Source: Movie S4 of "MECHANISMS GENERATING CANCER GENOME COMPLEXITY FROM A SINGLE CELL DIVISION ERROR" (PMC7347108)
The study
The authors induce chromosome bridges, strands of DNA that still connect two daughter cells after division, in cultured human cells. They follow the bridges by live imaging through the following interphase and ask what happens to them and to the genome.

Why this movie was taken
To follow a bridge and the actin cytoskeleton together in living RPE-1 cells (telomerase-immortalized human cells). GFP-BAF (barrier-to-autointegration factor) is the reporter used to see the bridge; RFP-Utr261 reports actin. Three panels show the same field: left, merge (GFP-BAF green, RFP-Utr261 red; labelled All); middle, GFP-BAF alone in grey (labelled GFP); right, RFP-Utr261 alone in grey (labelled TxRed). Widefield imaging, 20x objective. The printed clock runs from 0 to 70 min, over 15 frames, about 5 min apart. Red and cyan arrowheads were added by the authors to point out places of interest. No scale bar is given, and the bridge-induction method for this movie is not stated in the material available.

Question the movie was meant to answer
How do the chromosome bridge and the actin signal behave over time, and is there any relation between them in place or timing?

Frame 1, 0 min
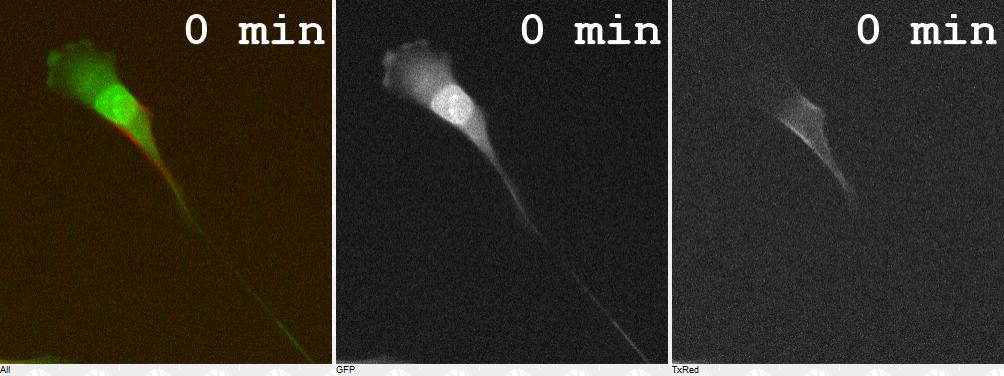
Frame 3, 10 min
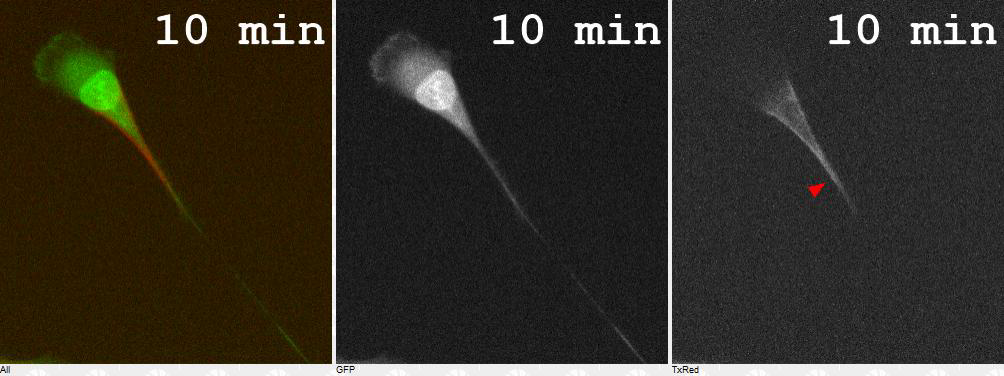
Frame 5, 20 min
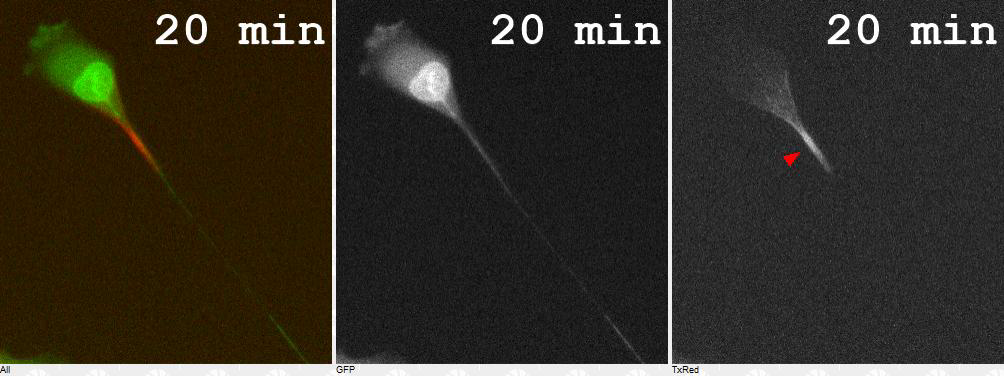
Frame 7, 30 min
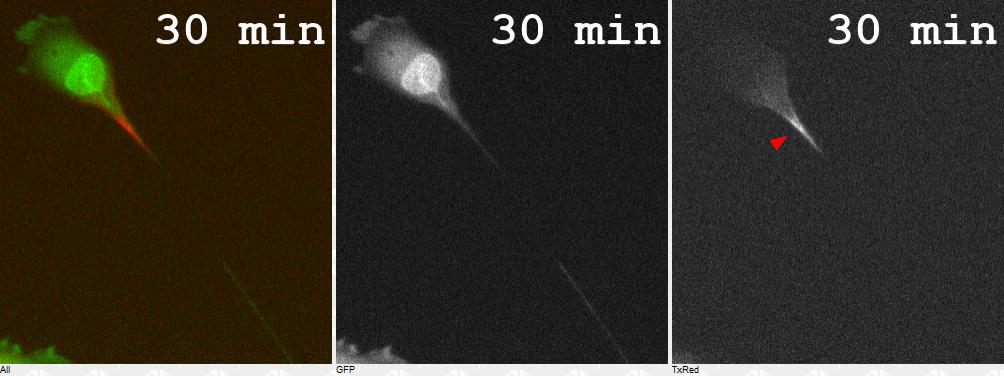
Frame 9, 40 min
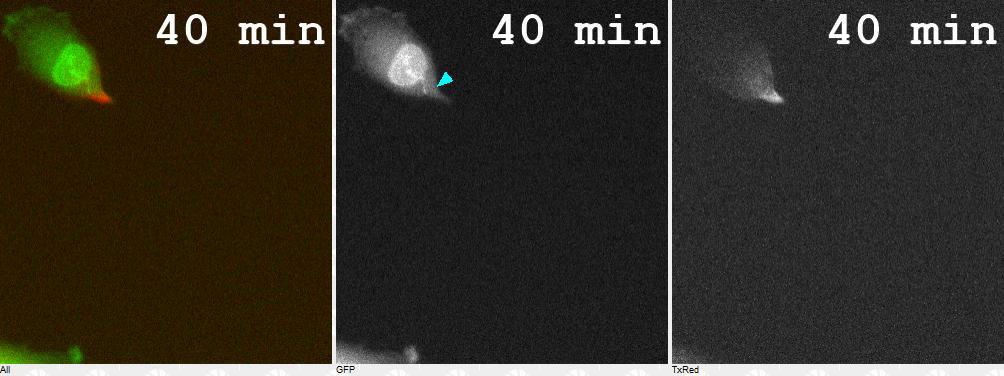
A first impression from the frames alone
The actin tail slides back along the bridge and leaves a growing length of DNA strand outside it. Seen: from 10 to 25 min the actin tip withdraws toward the nucleus in steps, the largest by eye at 10-15 min, while the GFP-BAF strand stays continuous and traceable beyond it. Inference: the actin-filled cell process and the chromatin are not rigidly joined, so the cortex slips over the DNA. Contraction would then load the bridge through friction or a local grip rather than by simple towing. The exposed strand may still have a thin membrane sleeve that Utr261 does not show.

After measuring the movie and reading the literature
Shrinking actin tail stretches the DNA bridge
In the one cell filmed, as its actin-rich tail shortens, more of the DNA strand joining it to its sister shows beyond the tail; the strand seems to be stretched and partly drawn in, and whether the tail also slips over it cannot be settled.

The test that would decide this finding cannot be run: no resolved mark sits on the chromatin inside the actin tail, and only one event (1 of 1) was filmed with actin. What follows concerns that event.

The cell crawls away from its sister, trailing an actin-rich tail around the base of the chromosome bridge. From 10 to 25 min the actin tip withdraws 47-59 pixels, depending on threshold, while the edge of the nucleus moves 16. GFP-BAF stays detectable beyond the tip. The observation is therefore real, except that the largest step falls at 10-15 min only at a low threshold, where a faint extension disappears.

A brightness step far along the bridge stays at 289-305 pixels. With that end nearly fixed, the exposed strand must lengthen whether a firm grip stretches it or a slipping one pays it out.

Pure slip predicts a still outer strand. Instead, signal at 235-288 falls from 42 to 25 units per pixel while the bright reference is steady and, in the narrow band, the part nearer the cell rises. Points of equal cumulative signal move towards the cell beyond a static-strand null at 5 of 6 nested coordinates; the sixth does not. This assumes that BAF travels with DNA. Against it, total exposed GFP rises 25-47%, close to slip alone, and some coordinates move only 4-10 pixels. Stretching with at least partial grip fits best; additional slip is not excluded. Cause and mechanism are untested.

Elsewhere, in Movie S3 (one bridge, frames 7-14, by eye) the bright-dim boundary moves from about (320,320) to (430,405) while the process tip stays near (310,315): chromatin moves relative to the margin, but inward. In Movie S5 (one marked pair) cells round up in Latrunculin A and leave an intact strand between them, so exposure need not mean breakage.

The source paper, the nearest report, plots this movie in Fig. S5A and describes actin contraction, stretching of taut segments, myosin II at the taut-slack junction and local force on bridge DNA. Only the measurements in this one event are added. I found no statement about slip in the passages read or in search results.

A side point: the bridge line is already absent over a wide gap at 30 min, whereas the caption puts breakage at 35; Fig. S5A omits that frame. A strand thinned below detection cannot be excluded.

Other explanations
1. Substantial slip of the cortex over DNA (first reader), about 25%. For: exposed GFP rises nearly as slip predicts. Against: a static outer strand fails at 5 of 6 nested coordinates, assuming BAF marks DNA; stretch plus partial slip fits everything.
2. Loss of dim distal actin rather than movement, about 10% as main cause. For: dim extension vanishes at 10-15 min. Against: the tail brightens and its half-peak point moves 120 to 74 px by 25 min.
3. Drift, focus or display artefact, under 5%. Against: the nucleus moves far less than the tip, the far bright segment holds its level, panel background is stable.
4. A membrane sleeve around the exposed strand: no reporter, not testable. BAF exchange as cause of the changed profile: not testable here, counted as a caveat to both 1 and the preferred reading.

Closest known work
PMC7347108 (opened; nearest): same movie and event; reports actin contraction, local loading and taut-segment stretching. Left as new: only tip positions, the fixed far mark and the GFP redistribution, in one event. PMC12528419 (opened, selected passages): LINC-dependent nuclear tension and actin patches at bridge bases in cytokinesis; there actin protects bridges; no tail retraction in the passages read. PMC12940321 (opened, selected passages): review of those patches; same difference. PMC6863396 (abstract only): RhoA-driven rear retraction in migrating cells, no bridge. PMC8505897 (abstract only): bridges breaking in mitosis. No search abstract described cortex slipping over bridge chromatin.

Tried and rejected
Integrated exposed GFP as proof of slip: rejected, BAF is not known to be conserved and the redistribution test points the other way. Proximal step fit as a chromatin mark: fails at 25 min. Cross-correlation at the far mark: it moves by -11 to +5 px, no steady towing. Automated tracking in Movie S3 was erratic in several frames; only frames 7-14 checked by eye are used. A spike-in line in a check was not carried through, so sensitivity of the static-strand test to a known shift was not measured. Movie S1 gives no actin test; S6 was not analysed.

